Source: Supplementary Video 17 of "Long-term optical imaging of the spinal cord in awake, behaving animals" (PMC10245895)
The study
The authors implant a chamber and a clear window over the lumbar spinal cord of mice, using fluoropolymer membranes to limit scar regrowth, and image the same cord repeatedly over months, with software to correct motion.

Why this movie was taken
To follow microglia in one CX3CR1-EYFP mouse before and after spared nerve injury (SNI, a neuropathic pain model: two branches of the sciatic nerve tied and cut), here for the left hindpaw. EYFP labels monocytes, including microglia, in the meninges and cord. Single panel, one-photon widefield view of both sides of the dorsal cord, sessions aligned to each other. Grey is fluorescence; red overlay marks areas of greater fluorescence (threshold not stated). The paper says the midline dorsal vein and ascending venules are visible through such windows. Printed labels give the day (-7 to 118) and state (Baseline or Injury); day 0 is presumably the surgery. Several frames per session are likely, so frames are not evenly spaced in time. Scale and image orientation are not stated.

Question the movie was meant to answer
Does CX3CR1-EYFP fluorescence on either side of the cord change after nerve injury, and if so where, when and for how long?

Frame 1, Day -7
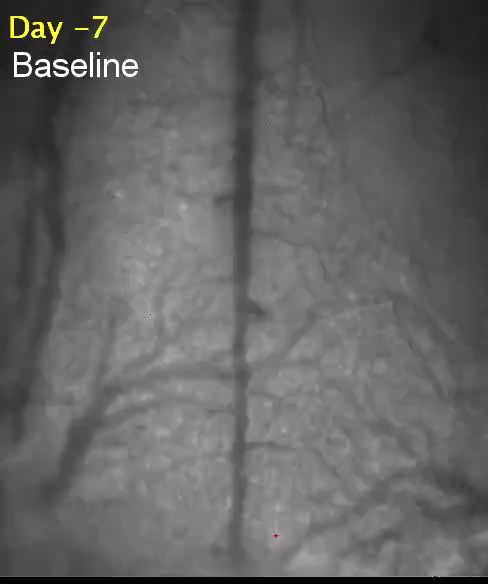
Microglia, the resident immune cells of the spinal cord, are at their pre-injury baseline here, a week before the nerve is cut, with no focus of raised CX3CR1-EYFP signal on either side. The reporter also labels monocyte-lineage cells in the meninges, and widefield light sums all of these through depth, so the diffuse glow is a population signal, and the small bright specks could be superficial macrophages or clustered cells. Blood carries little label and absorbs light, so the midline dorsal vein and the venules draining into it stand out as dark channels and give a fixed map for later sessions.

In healthy cord, microglia tile the tissue and survey it with motile processes. The sciatic branches to be cut carry sensory axons that enter the lumbar dorsal horn on the same side. In other work, injured sensory neurons release signals such as CSF1 that make microglia there multiply and enlarge, while the opposite side changes far less. The experiment asks whether that one-sided response appears, and for how long.

The high-fluorescence overlay marks only one tiny spot beside the midline. Mild side-to-side brightness differences already exist, probably from uneven illumination or tissue over the cord, so later asymmetry must be judged against this frame.

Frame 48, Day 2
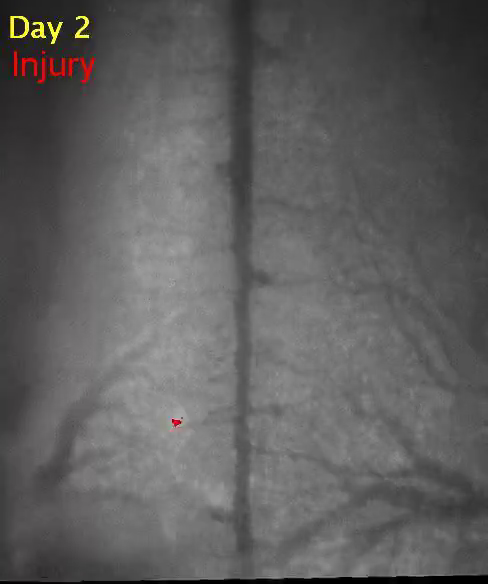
Microglia show no reaction that can be told from baseline two days after the nerve was cut. A compact focus of raised CX3CR1-EYFP signal, with a faint halo, lies between the midline vein and a lateral venule, on the side opposite the Day -7 spot. It keeps its place relative to the vessels through the Day 2 session, but it is no larger than specks that came and went on both sides on Day -5. A speck also appeared on the other side on Day 0, and a small bright patch on Day 1 lay on the same side as the Day 2 focus, but at a different place.

The diffuse glow on this side has crept up too, from 2–8% brighter than the opposite side at baseline to about 16%. Cord farther along shows a similar shift between the sides, so uneven illumination could explain most of it.

An early response would be plausible: in other work, injured sensory neurons raise CSF1 within a day (PMC4829214) and spinal microglia begin dividing on day 2 (PMC9001707). A few superficial macrophages could look the same as this focus, and orientation is not stated.

The venules crossing to the midline have faded since baseline, probably because focus or cord position changed, so small brightness differences deserve caution.

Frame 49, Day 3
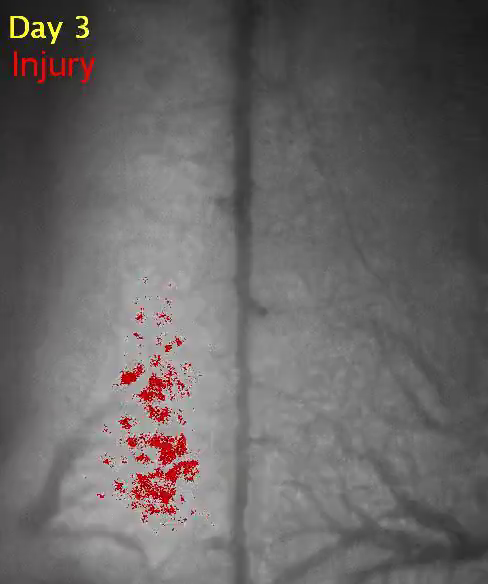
Microglia on one side of the cord now appear to be mounting the expected reaction. By Day 3, raised CX3CR1-EYFP signal fills a broad strip running along the cord between the midline vein and the lateral venule, with none marked on the opposite side. Judged against nearby vessel branches, the Day 2 focus falls within this strip, so it may have been an early part of the response.

The long, off-midline shape fits the dorsal horn zone where several segments of sciatic sensory axons end, so this is probably the injured side. In other work, microglia there divide strongly around day 3, enlarge and raise CX3CR1; brightness alone cannot separate these, or exclude some meningeal macrophages. Some gaps in the strip probably reflect venules absorbing light rather than resting microglia.

The overlay's jump overstates the speed, because a modest rise can cross a threshold. The surrounding tissue on this side is also brighter, so uneven illumination may contribute; persistence in later sessions is the test.

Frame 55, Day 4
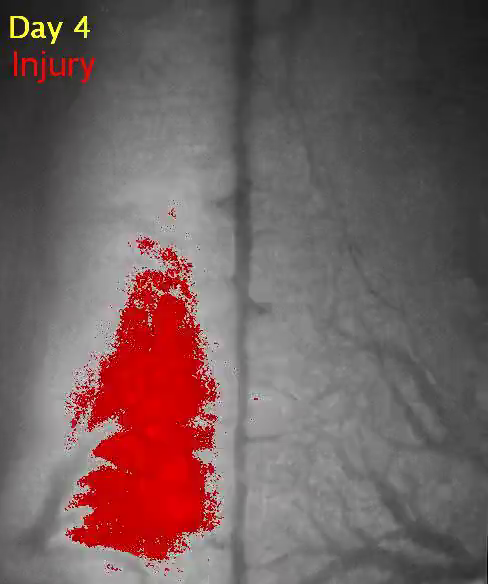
Microglia on the reacting side have escalated sharply: between the Day 3 and Day 4 sessions, the scattered foci of raised CX3CR1-EYFP signal merged into one continuous territory, longer along the cord and wider toward both the lateral venule and the midline. The overlay is brightest toward its core, and the unmarked tissue around it has brightened too, so this looks like a real, graded rise rather than only a threshold crossing. The opposite side has just a few specks by the midline, as expected if signals from cut sensory axons act locally.

In other work, dorsal horn microglia are still multiplying at this stage, mostly by local division rather than monocyte entry. More cells, larger cells and higher reporter expression probably all contribute. Scattered light broadens the glow, so its edge overstates the zone of reacting cells.

Many Day 3 gaps have filled, so they were probably tissue just below threshold rather than venules as I suggested; notches remaining at the lateral edge do follow venule branches.

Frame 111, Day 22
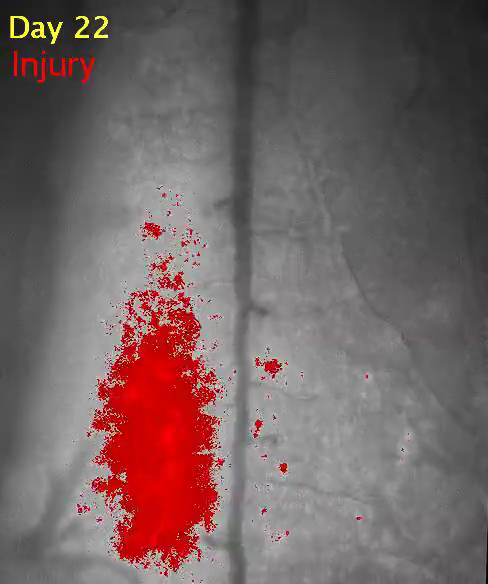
Microglia on the reacting side have moved from rapid build-up to a sustained reaction. Raised CX3CR1-EYFP signal holds the same off-midline territory in every session from Day 4 to Day 22, passing the persistence test set on Day 3. Its extent is greatest on Day 14, but only in that session: it grew by about 40% from Day 13, lost a third by Day 15, partly recovered by Day 18 and is back near its Day 13 extent by Day 22. Steps this fast cannot be cell loss and regrowth, so neither a true peak nor a true decline is shown.

In other work, microglial division after nerve injury ends by about day 7 (PMC9001707), while IBA1 in dorsal horn microglia stays raised much longer (PMC4813213). Surviving cells, rather than continued expansion, probably hold the plateau here.

On the opposite side, a patch of foci beside the midline appears with the Day 14 surge, fades, and foci become numerous again from Day 19. They shift between sessions, so they could be meningeal macrophages, tissue near threshold in bright sessions, or a weak bilateral response. Venules there look fainter on Day 22, suggesting changed focus or overlying tissue.

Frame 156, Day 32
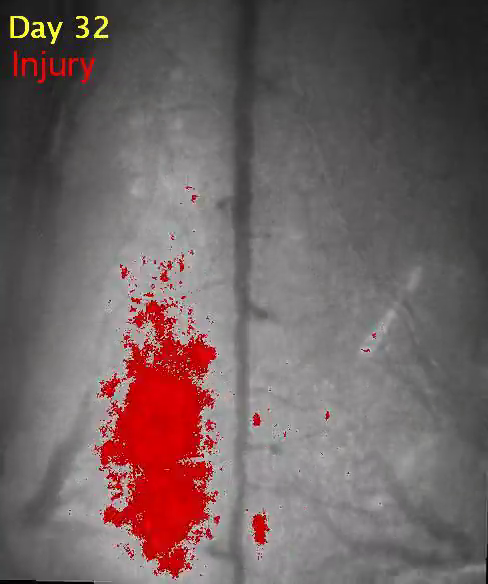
Microglia on the reacting side are still in a sustained reaction a month after injury, and it may be starting to contract. Raised CX3CR1-EYFP signal keeps the same dorsal horn territory in every session, but its extent swings: broad on Day 24, a third smaller on Day 25, broadest on Day 27, then shrinking each session to less than half of that by Day 31. By Day 32 it has regrown by half, too quickly for cell turnover, so only the modest net shrinkage since Day 22 could be biological. In other work, surplus microglia are lost over weeks and survivors lower their activation; either would dim the margins first, where signal sits nearest threshold.

The opposite-side foci near the midline swell on Days 24 and 27 and nearly vanish by Day 31, along with the main territory's changes. That shared rise and fall suggests session brightness or focus and weakens the case for a bilateral response. A bright streak near the opposite lateral venule, with a second compact focus close by, appears on Day 27. Only compact foci are marked there on Days 28–29, and the streak is plain again on Day 32. It could be meningeal macrophages or surface material.

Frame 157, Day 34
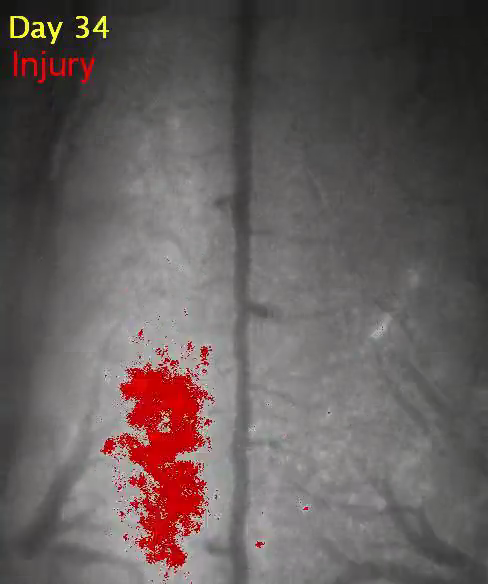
Microglia on the reacting side still hold a one-sided reaction at Day 34, and the loss of marked CX3CR1-EYFP signal since Day 32 does not show that they have weakened. The strip has lost most of its tapering end and its lateral fringe, and a small gap has opened inside the formerly solid core, so even the strongest tissue now lies close to threshold.

The whole field is dimmer, however: the strip, the matching cord on the opposite side and the cord beyond the tapering end have all dropped by roughly 7–14%, and the strip by no more than the rest. The midline foci on the opposite side also nearly vanish. Lower session brightness can therefore account for the change, and two days is too short for much microglial death. Any slow fall in reporter expression or cell number is hidden beneath it.

The notch on the strip's midline side recurs and deepens, consistent with a venule absorbing light from cells close to threshold. The streak near the opposite lateral venule is shorter and unmarked, favouring transient surface material or mobile macrophages over a lasting microglial focus.

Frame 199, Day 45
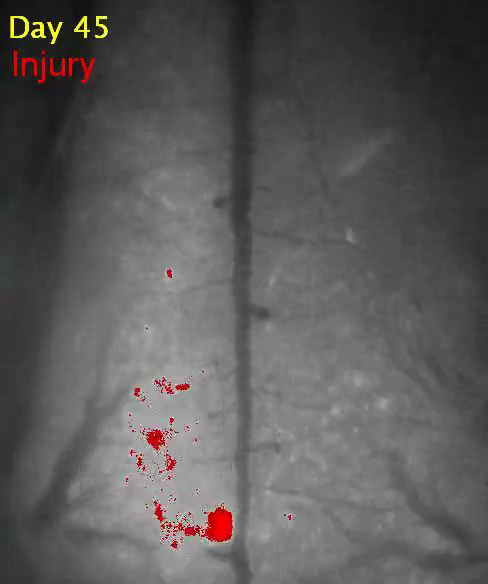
Microglia on the reacting side now appear to be coming down from their sustained reaction. The strip of raised CX3CR1-EYFP signal was solid again on Day 36, so the Day 34 gap was mostly session variation. It then dipped on Day 37, recovered on Day 38, thinned on Day 39, broke up by Day 43 and is only scattered islands on Day 45, its smallest since the response was established. Fine venules remain visible, so gross defocus is unlikely, but dimmer illumination could exaggerate the loss. The surviving islands lie within the old territory, as expected if reporter expression or cell number is falling gradually; in other work both decline over weeks.

A compact, intense focus beside the midline vein, present on Days 43 and 45, lies outside the strip's core. It brightens locally while the strip fades, so it is probably clustered meningeal or perivascular macrophages rather than renewed dorsal horn reaction. Opposite-side foci on Days 38–39 had largely gone by Day 43, giving no sustained bilateral response.

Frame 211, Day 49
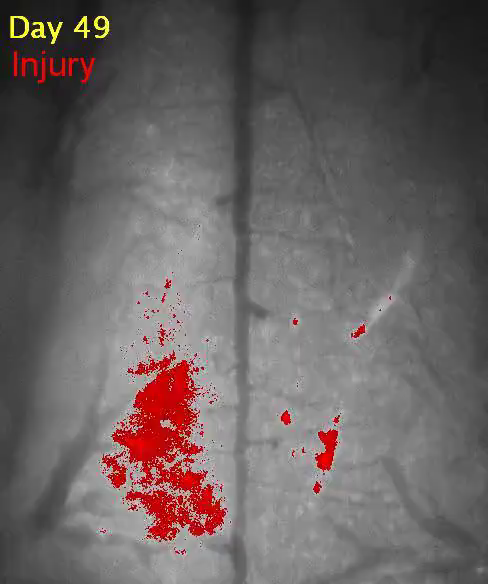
Microglia on the reacting side have not resolved their response: seven weeks after injury, raised CX3CR1-EYFP signal again fills much of the old dorsal horn territory. The Day 45 islands multiplied by Day 46 and had merged into a solid core by Day 49, with a thin, broken tapering end. The rebound is almost certainly brighter imaging: between Days 45 and 49 the strip gained about 13% in brightness and the matching cord on the opposite side about 15%. The contrast between the sides has stayed near 1.2-fold, so the cells did not visibly change. That contrast was about 1.45-fold in the first two weeks, so an easing of the reaction remains possible, but a gradual brightening of the opposite side could lower it too.

The intense focus beside the midline vein persisted on Day 46 but is gone by Day 49 as the strip strengthens, so it was independent of the strip: transient macrophages or surface material. The opposite side gains a compact patch, too localised to show a bilateral response. The streak there has shifted along the cord relative to the venules, favouring material on the window or overlying tissue over resident microglia.

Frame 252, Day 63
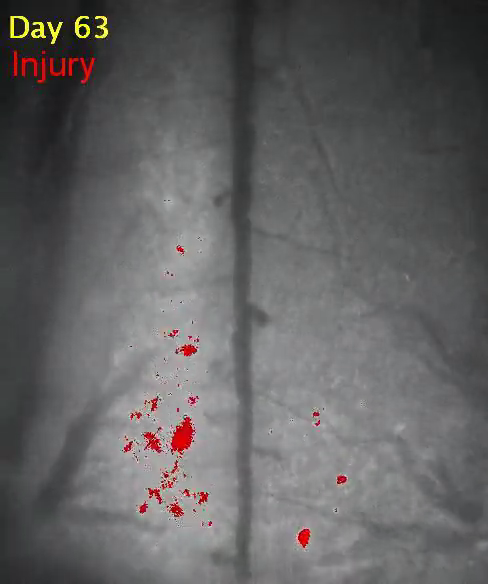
Microglia on the reacting side still show a regional reaction in most sessions to Day 61, but by Day 63 the marked signal is almost as sparse as on Day 45. Raised CX3CR1-EYFP signal ran along the dorsal horn on Days 52–54, thinning by Day 54, surged on Day 60, then shrank sharply by Day 61 to scattered islands on Day 63. Microglia cannot divide or be cleared that fast. From Day 60 to 61 the whole field dimmed, so that loss is largely session brightness. From Day 61 to 63 the opposite side and the cord beyond the strip brightened slightly while the strip dimmed a little further, so the last step was local: loss of the strip's intense core accounts for part, and uneven illumination or lower reporter expression could add to it. After the Day 49 rebound this cannot yet be called resolution.

The intense core on Days 60–61 kept its place as the strip shrank, then vanished; Day 63's compact focus lies elsewhere along the cord. Both could be transient macrophage clusters. The opposite side has only small, shifting foci, so no sustained bilateral response appears. Its streak faded and was gone by Day 60, which argues against a lasting microglial focus.

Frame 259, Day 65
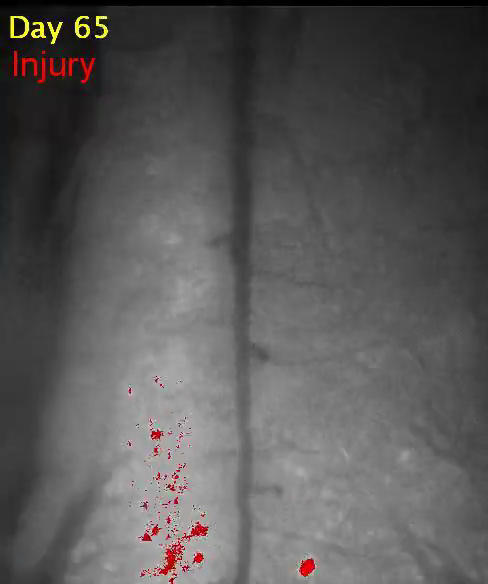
Microglia on the reacting side still carry a regional reaction nine weeks after injury. Their raised CX3CR1-EYFP signal goes from Day 63's islands to a dense dorsal horn strip on Day 64, then back to scattered islands by Day 65. The strip holds steady throughout the Day 64 session, but cells cannot be made and cleared within a day on either side of it. This supports the Day 63 view that such collapses are mostly differences between sessions.

The large lateral venule on that side nearly vanishes on Day 64 and returns on Day 65, so focus or overlying tissue probably changed. On Day 65 the vessel branches have also shifted along the cord, pushing part of the reacting territory out of view and exaggerating the loss. The surviving islands still lie within the old strip.

On the opposite side, one compact focus keeps roughly the same place relative to the vessels in all three sessions while the strip swings. It is probably a local macrophage cluster and too confined to indicate a bilateral response.

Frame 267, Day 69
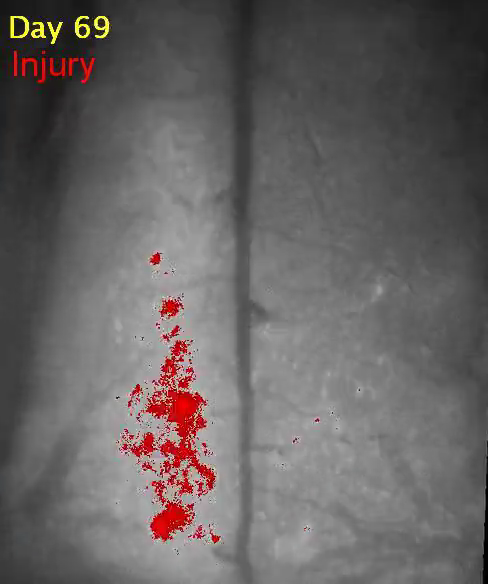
Microglia on the reacting side still hold their regional reaction ten weeks after injury. Raised CX3CR1-EYFP signal, only islands through the Day 65 session, forms a dense, patchy dorsal horn strip with a broken tapering end by Day 69. Late on Day 65 the vessels returned to their usual alignment and the marked area about doubled, yet the strip stayed scattered, so displacement explains only part of that weak session. Between Days 65 and 69 the strip and the matching cord on the opposite side brightened by a similar small proportion, so the recovery is mostly a brighter session, although four days could allow some change in reporter expression. The lateral venule stays soft on Day 69 while fine vessels elsewhere are somewhat clearer, suggesting altered focus or overlying tissue.

Two intense cores stand out within the strip. One overlies the densest Day 65 island, while the other lies where signal was sparse; dense microglia or superficial macrophage clusters could produce either.

The opposite-side focus has shrunk to a speck at the same vascular position while the strip strengthened, so overall brightness cannot explain both. Its macrophages, if that is what they were, probably dispersed or dimmed, and no bilateral response appears.

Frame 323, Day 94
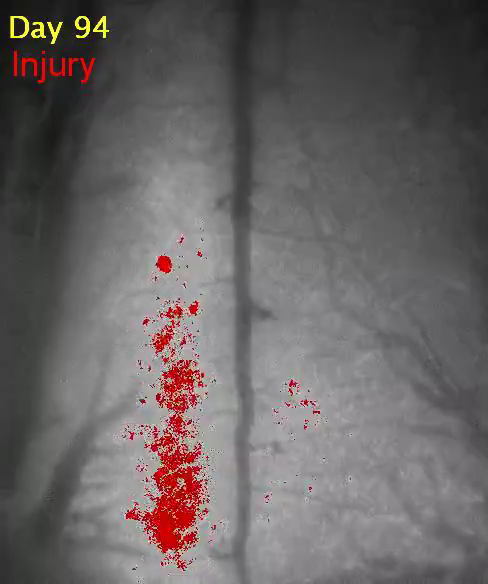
Microglia on the reacting side still sustain a regional reaction three months after injury, with no steady decline. Raised CX3CR1-EYFP signal is broken on Day 71 but fills a wide, solid dorsal horn territory by Day 76 and through Day 79, remains extensive on Days 91–92, then halves by Day 93 and is a narrow, grainy strip on Day 94. Between Days 71 and 76 the strip brightened by about 19% and the opposite side by about 7%. Cord beyond the strip also gained on the reacting side relative to the other, so light fell unevenly, but the recovery weakens my Day 63 suggestion of an underlying loss. The last drop comes with dimming on both sides, and vessels are sharper on Day 94 than on Day 69, so dimmer illumination fits better than defocus; clearing so many cells in three days is improbable. The Day 91 gap lies where a lateral venule's branch crosses, as expected if its blood absorbs light.

On the opposite side, a patch of foci beside the midline reappears on Day 77 in the same band as those of Days 14, 24 and 27. It spreads along the cord on Day 91, is largest on Day 92 and shrinks by Day 94. Its return to one place makes a weak bilateral reaction more plausible than I judged, but brighter sessions lifting ordinary tissue over threshold, or local macrophages, could produce it.

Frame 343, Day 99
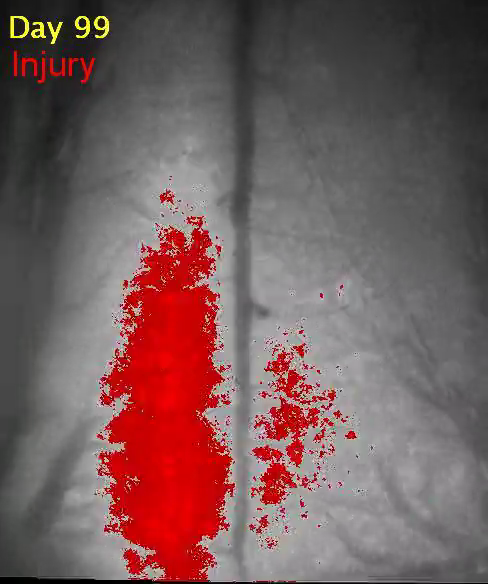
Microglia on the reacting side still maintain their regional reaction 14 weeks after injury, and the Day 94 thinning was not the start of its resolution. Raised CX3CR1-EYFP signal is a broad, solid dorsal horn strip again on Day 95. It narrows on Day 96, mainly at the tapering end, then widens through Day 97 to a bright, almost unbroken territory on Day 99. Rebuilding such a population overnight is implausible, so much of the swing is probably session brightness or focus; the lateral venule is blurred by Day 99. The lasting feature is the one-sided territory itself, probably reflecting more microglia or higher reporter expression. Its lateral notch stays where a venule branch crosses, consistent with blood absorbing light.

The opposite-side patch recurs in every session, growing and shrinking with the strip and peaking on Day 99. Its fixed place argues against wandering macrophages alone, but the shared swings suggest dorsal horn tissue close to threshold, so a weak bilateral reaction remains possible but unproven.

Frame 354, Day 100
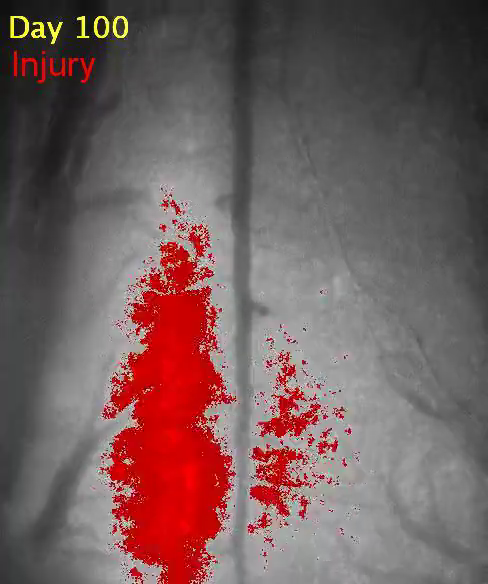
Microglia on the reacting side hold their regional reaction essentially unchanged into Day 100, with the raised CX3CR1-EYFP signal still a solid dorsal horn strip. Only its lateral fringe and tapering end are slightly thinner, within the variation among views of the same session. The large lateral venule is sharper than on Day 99, yet the strip is nearly as broad, so the blur I noted then did not create that broad territory. A stable excess of microglia, or lastingly higher reporter expression, remains the likely basis.

The sharper venule also lines up with a deeper, narrower notch in the strip, strengthening the view that blood there absorbs light rather than that reacting cells are missing.

The opposite-side patch keeps its place and is slightly more broken. Its persistence fits fixed tissue close to threshold, but cannot distinguish a weak bilateral reaction from ordinary tissue brightness.

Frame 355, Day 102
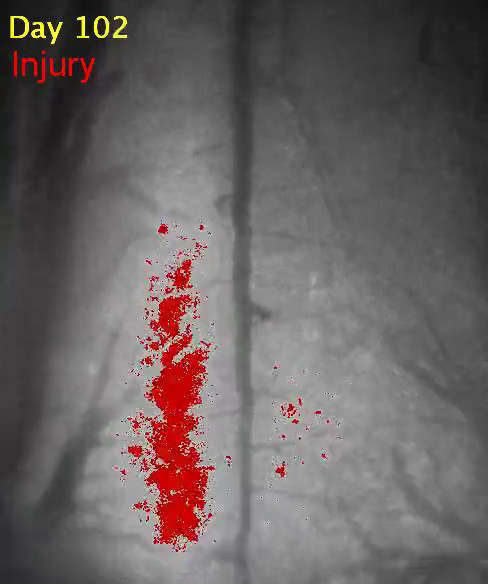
Microglia on the reacting side still hold a one-sided reaction at Day 102, but their raised CX3CR1-EYFP signal has contracted to a narrow strip along the dorsal horn. Signal is lost from both flanks and both ends, while what survives overlies the Day 100 core, as expected if the whole profile dropped relative to threshold.

Two days is too short to clear that many microglia. The strip dimmed by about 15%, but so, by about 12%, did the unmarked cord lateral to it; the opposite side lost only about 6% and the cord well beyond the tapering end did not dim at all. Less light reaching the reacting side, from tilt, position or illumination, therefore probably explains most of the change. The lateral venule is no softer than on Day 100, which argues against defocus. Lower reporter expression could contribute a little, and similar dips have reversed before.

The opposite-side patch shrinks to a few specks with that small dimming, which fits tissue close to threshold and gives no added support for a bilateral reaction. The side-to-side difference remains clear even in this weaker session, so it is the more reliable sign of lasting microglial change.

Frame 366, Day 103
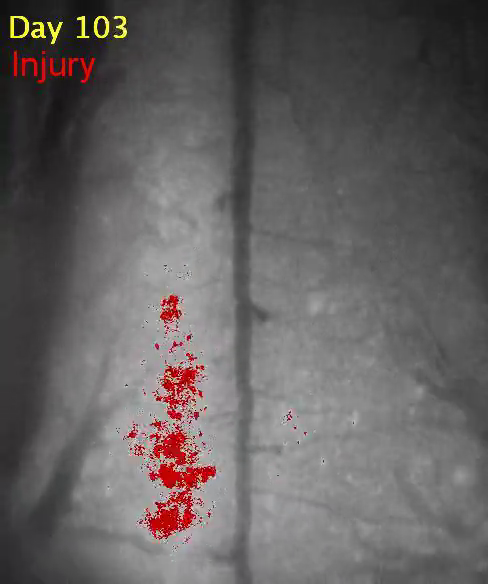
Microglia on the reacting side remain the only ones with a marked regional signal at Day 103, but their strip of raised CX3CR1-EYFP fluorescence has broken into islands along the Day 102 core. The tapering end has largely dropped out, while the densest signal survives toward the opposite end, where the strip was most solid. That pattern fits a general fall toward threshold that spares the brightest tissue.

The strip was steady throughout the Day 102 session and already reduced when Day 103 began, then its islands thinned further within that session. Cells cannot be cleared within a session, so changing focus, cord position or bleaching probably contributes. The lateral venule is softer than on Day 102, although some fine midline branches remain clear.

The opposite-side specks have almost vanished too, again favouring a shared brightness change. A slow decline in microglial number or reporter expression is possible beneath it, but after earlier rebounds, two weak sessions do not establish resolution.

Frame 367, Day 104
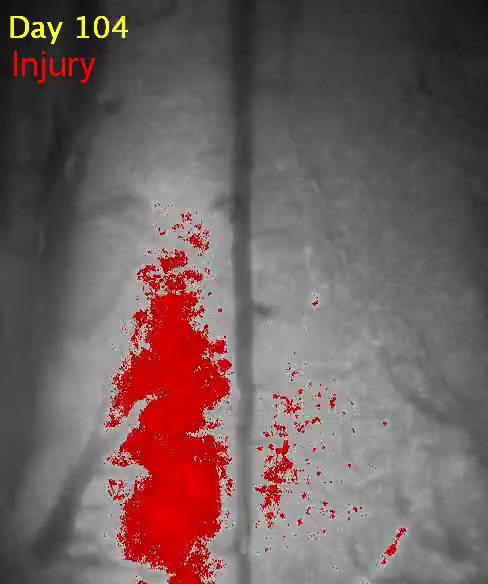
Microglia on the reacting side still sustain their regional reaction 15 weeks after injury, and the weak sessions of Days 102–103 were not its resolution. By Day 104 the Day 103 islands of raised CX3CR1-EYFP signal have merged into a broad, solid dorsal horn territory, brightest where the densest islands lay, with a broken tapering end. One day is too short to rebuild such a population by division, so the cells were probably there all along, near threshold.

The whole field is brighter: the opposite side and the cord beyond the tapering end have gained about 8–10%, so session brightness explains much of the return. The strip gained about 22% and the cord lateral to it about 17%, so the reacting side also received more light than the rest, probably from changed tilt or illumination. The lateral notches return where venule branches enter, consistent with absorption by blood.

The opposite-side patch regrows with the strip as scattered foci, again leaving a weak bilateral reaction unproven. A separate elongated focus farther out on that side is newly marked, possibly meningeal macrophages or surface material.

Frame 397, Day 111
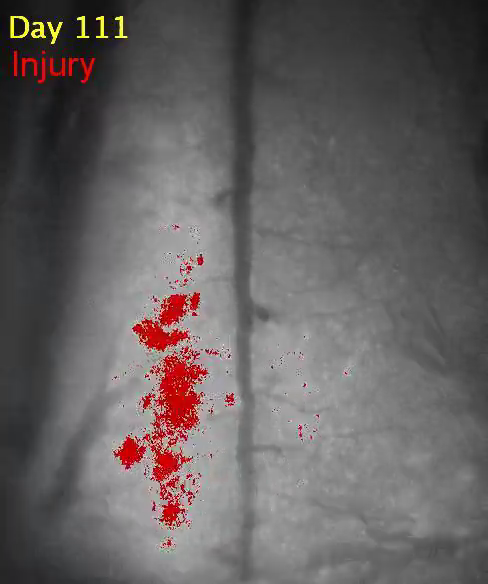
Microglia on the reacting side still show a one-sided reaction 16 weeks after injury, although it looks weak again by Day 111. Raised CX3CR1-EYFP signal stays a solid dorsal horn strip through Day 110, narrowing unevenly with a slight recovery on Day 108, then breaks into islands by Day 111. That last step is too fast for cell clearance, and similar dips have reversed.

A uniform fall toward threshold does not fit this time, because the end of the strip that was brightest on Day 104 is now among the most depleted, while the middle survives. From Day 110 to 111 the strip and the cord lateral to it dim by 10–15% while the cord beyond the tapering end brightens by about as much, and the lateral venule, faint on Day 110, regains contrast. Focus, tilt or illumination therefore probably changed; gradual loss of reporter expression could contribute. One lateral island matches a lobe marked on Days 107–110, perhaps a local cluster of microglia or macrophages.

The opposite-side patch condenses by Day 108, then falls to specks by Day 110 while the strip is still solid. The two are therefore not locked together, but no lasting bilateral reaction is shown. The elongated outer focus has gone, favouring transient macrophages or surface material.

